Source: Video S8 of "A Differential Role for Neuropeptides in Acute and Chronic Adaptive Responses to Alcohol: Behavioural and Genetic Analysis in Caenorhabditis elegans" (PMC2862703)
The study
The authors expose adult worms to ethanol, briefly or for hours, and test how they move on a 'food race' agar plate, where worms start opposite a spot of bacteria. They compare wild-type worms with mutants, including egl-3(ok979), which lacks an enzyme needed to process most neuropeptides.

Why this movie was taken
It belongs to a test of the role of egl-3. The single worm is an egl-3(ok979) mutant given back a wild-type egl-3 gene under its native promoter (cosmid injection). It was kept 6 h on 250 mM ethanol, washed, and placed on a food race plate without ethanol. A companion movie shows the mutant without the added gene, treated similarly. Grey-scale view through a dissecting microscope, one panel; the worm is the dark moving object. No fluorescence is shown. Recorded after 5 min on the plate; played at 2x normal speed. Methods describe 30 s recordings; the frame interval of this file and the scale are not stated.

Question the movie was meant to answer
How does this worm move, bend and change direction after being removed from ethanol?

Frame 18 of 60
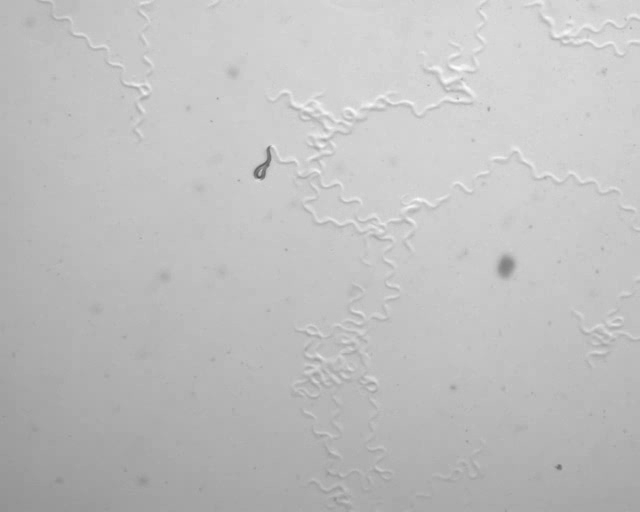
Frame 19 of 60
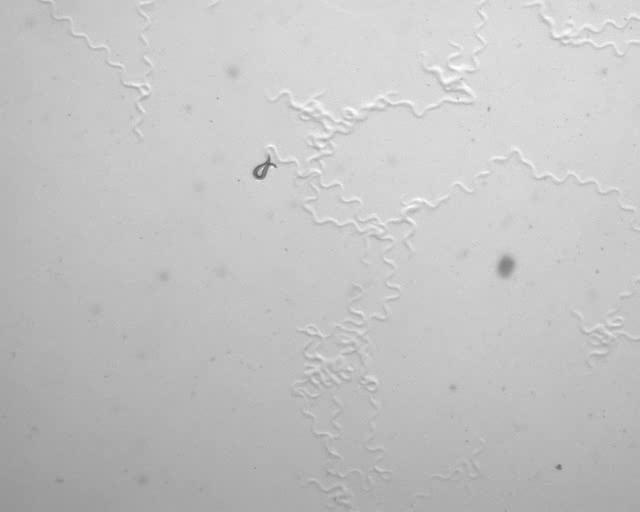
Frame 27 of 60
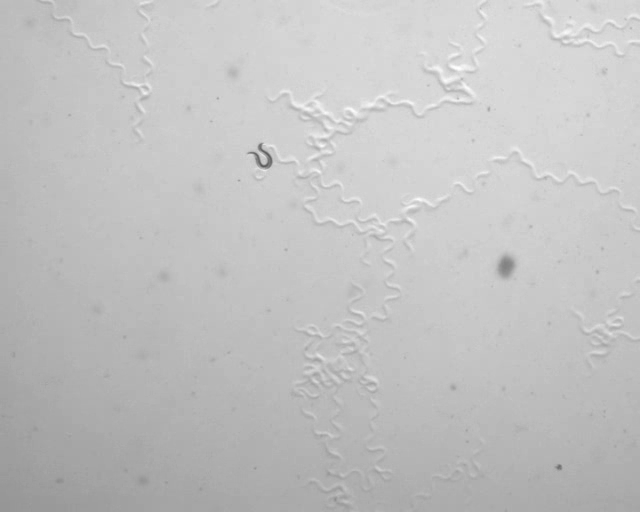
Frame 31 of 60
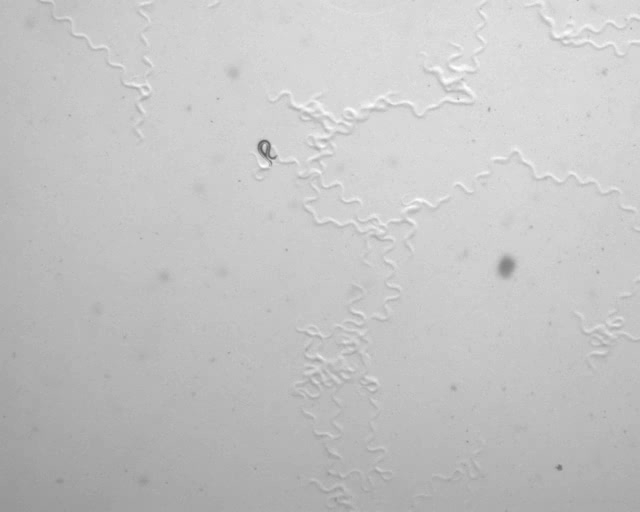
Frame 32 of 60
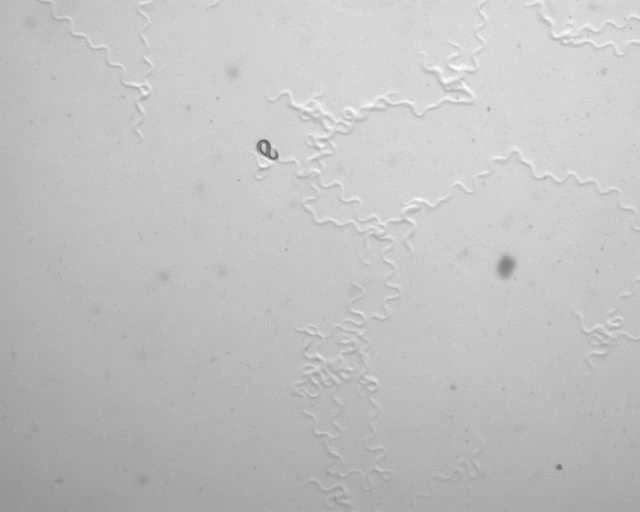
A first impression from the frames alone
Each end of the body leads at least one contact loop, so some looping is tail-led whichever end is the head. Seen: one end curls back to the midbody at 17-19, and the opposite end does so at 31 and again at 38-40. Swapping head and tail only swaps which loops are tail-led; it cannot remove them. This conclusion is therefore stronger than the notes' version, which depends on the head assignment. Established: omega turns are normally made by head and neck bending. Inference: deep-bend drive is available to both the forward and backward motor circuits, as if bend gain were raised along the body and not only in head steering. Ethanol withdrawal, the mutant background or overexpression from the transgene could each cause this.

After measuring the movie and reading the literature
Alcohol-withdrawn worm also loops tail-first while reversing
After removal from alcohol, this worm folds onto itself with each end of its body in turn, once with the front end leading and twice with the other end leading during a reversal, and one of two other withdrawn worms examined did the same.

What could not be tested comes first. There is one worm per condition, no rescued worm without alcohol, and no reversal in the withdrawn egl-3 movie. Cause, egl-3 dependence and mechanism are therefore open.

The observation itself is sound. In frames 1-20 the worm travels with end A in front, and A curls round and crosses its own midbody. Between 28 and 41 the body slides the other way with B in front, and B folds onto the body twice. From 42 A leads again. I followed this by eye in every frame and with fitted centrelines, three frames of which needed hand-placed starting points. So 1 of 3 contact loops is A-led and 2 of 3 are B-led, and whichever end is the head, some loops are tail-led. A is probably the head.

The B-led loops are not a tail version of the omega turn. The bend reverses sign each half-cycle (+14, -14, +14, -14 rad per body length): this is backward undulation made deep enough to touch.

Does that mean the backward motor circuit was changed? The control measurement speaks against so specific a claim. This worm's posterior bends deepen 1.8-fold on reversing (8.6 to 15.4), but naive wild type deepens 1.7-fold (5.7 to 9.8) and naive egl-3 1.6-fold (7.2 to 11.5, with one frame at 16.3). What sets the withdrawn worms apart is absolute depth and contact: 2 of 2 withdrawn worms seen reversing touch themselves tail-first, against 0 of 2 naive. The second is wild-type S4, with a median of 14.5, whose published tight ball winds up tail-first. Since S4 has no transgene, overexpression is not needed. Yet only 1 of this worm's 2 reversals reaches contact, and its forward bends overlap those of withdrawn egl-3.

The simplest account is that reversal normally deepens tail bends and withdrawal raises bending overall, pushing the tail past contact (about 0.5). Ordinary variation remains a serious rival (0.3).

The paper already shows raised whole-body bendiness in withdrawal, absent in egl-3 (Figs 10 and 11), with unchanged reversal length (Fig 6), and rescue of unaccompanied omega turns (Fig 12). Its measures do not separate direction of travel or leading end, and its discussion points to head and neck neurons. The new part is small: tail-led coils belong to the picture in two worms. Comparing posterior curvature during many reversals across naive and withdrawn wild-type, egl-3 and rescued worms would decide it.

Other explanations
1. Ends confused by the reader or tracker. For: tracker lost frames 27, 31, 42. Against: each frame inspected, fits continuous. Likelihood 0.03.
2. Ordinary variation in reversals. For: naive reversals deepen by the same ratio, S5 reaches 16.3, and only 2 naive reversals were seen. Against: no contact in either (closest tail gap in S5 0.18 body length; S1 by eye), while 2 of 2 withdrawn worms with a reversal touch. Likelihood 0.3.
3. Transgene or small body. For: area about 335 px, against medians of 491-659 px elsewhere. Against: wild-type S4 does it without a transgene. As sole cause 0.15.
4. Tail passively following a groove or the folded shape left by the omega turn. For: the first reversal backs out of an omega turn. Against: later B bends cut new track and take both signs; S4's tail loop does not follow an omega turn. Likelihood 0.1.
5. A discrete tail 'omega' program. Against: sign alternates every half-cycle. Likelihood 0.07.
These overlap and need not sum to one.

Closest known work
Nearest opened: PMC2862703 (source). Same worms, deep bends and ball coiling; what is left as new is that the loops include tail-led ones during reversal, here and in S4.
PMC5030097 (Broekmans 2016, opened by passages): resolves self-touching coils as body wave plus a head-curvature pulse that travels head to tail; differs because these loops are tail-led in backward travel.
PMC4646455 (FRPR-4, opened by passages): neuropeptide receptor overexpression deepens body bends through DVA; no ethanol, no tail-led loops in the passages read.
Abstract openings only, not opened: PMC6150489 (RHO-1, loopy bends), PMC12520774 (FLP-15, larger bends), PMC8626090 (NLP-12), PMC5780044 (A motor neurons in backward movement), PMC6062986 and PMC3614513 (tyramine, deep bends in omega turns), PMC2715377 (male tail posture in mating).

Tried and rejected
- 'Nearly twice the usual depth' as evidence of a backward gain change: dropped, because naive worms show nearly the same forward-to-reverse ratio.
- Tail omega turn: rejected, bends alternate in sign.
- Backward tracking from frame 60: confused ends and not used before frame 45.
- S4 fits at 17-20 failed and the end labels are swapped at 21-24; tail-first order there rests on enlarged frames.
- S1 fits after the reversal frames failed and are not used; 1 of 8 S1 forward fits was discarded.
- Darkness along the body as a head marker: weak and not discriminating in S1.

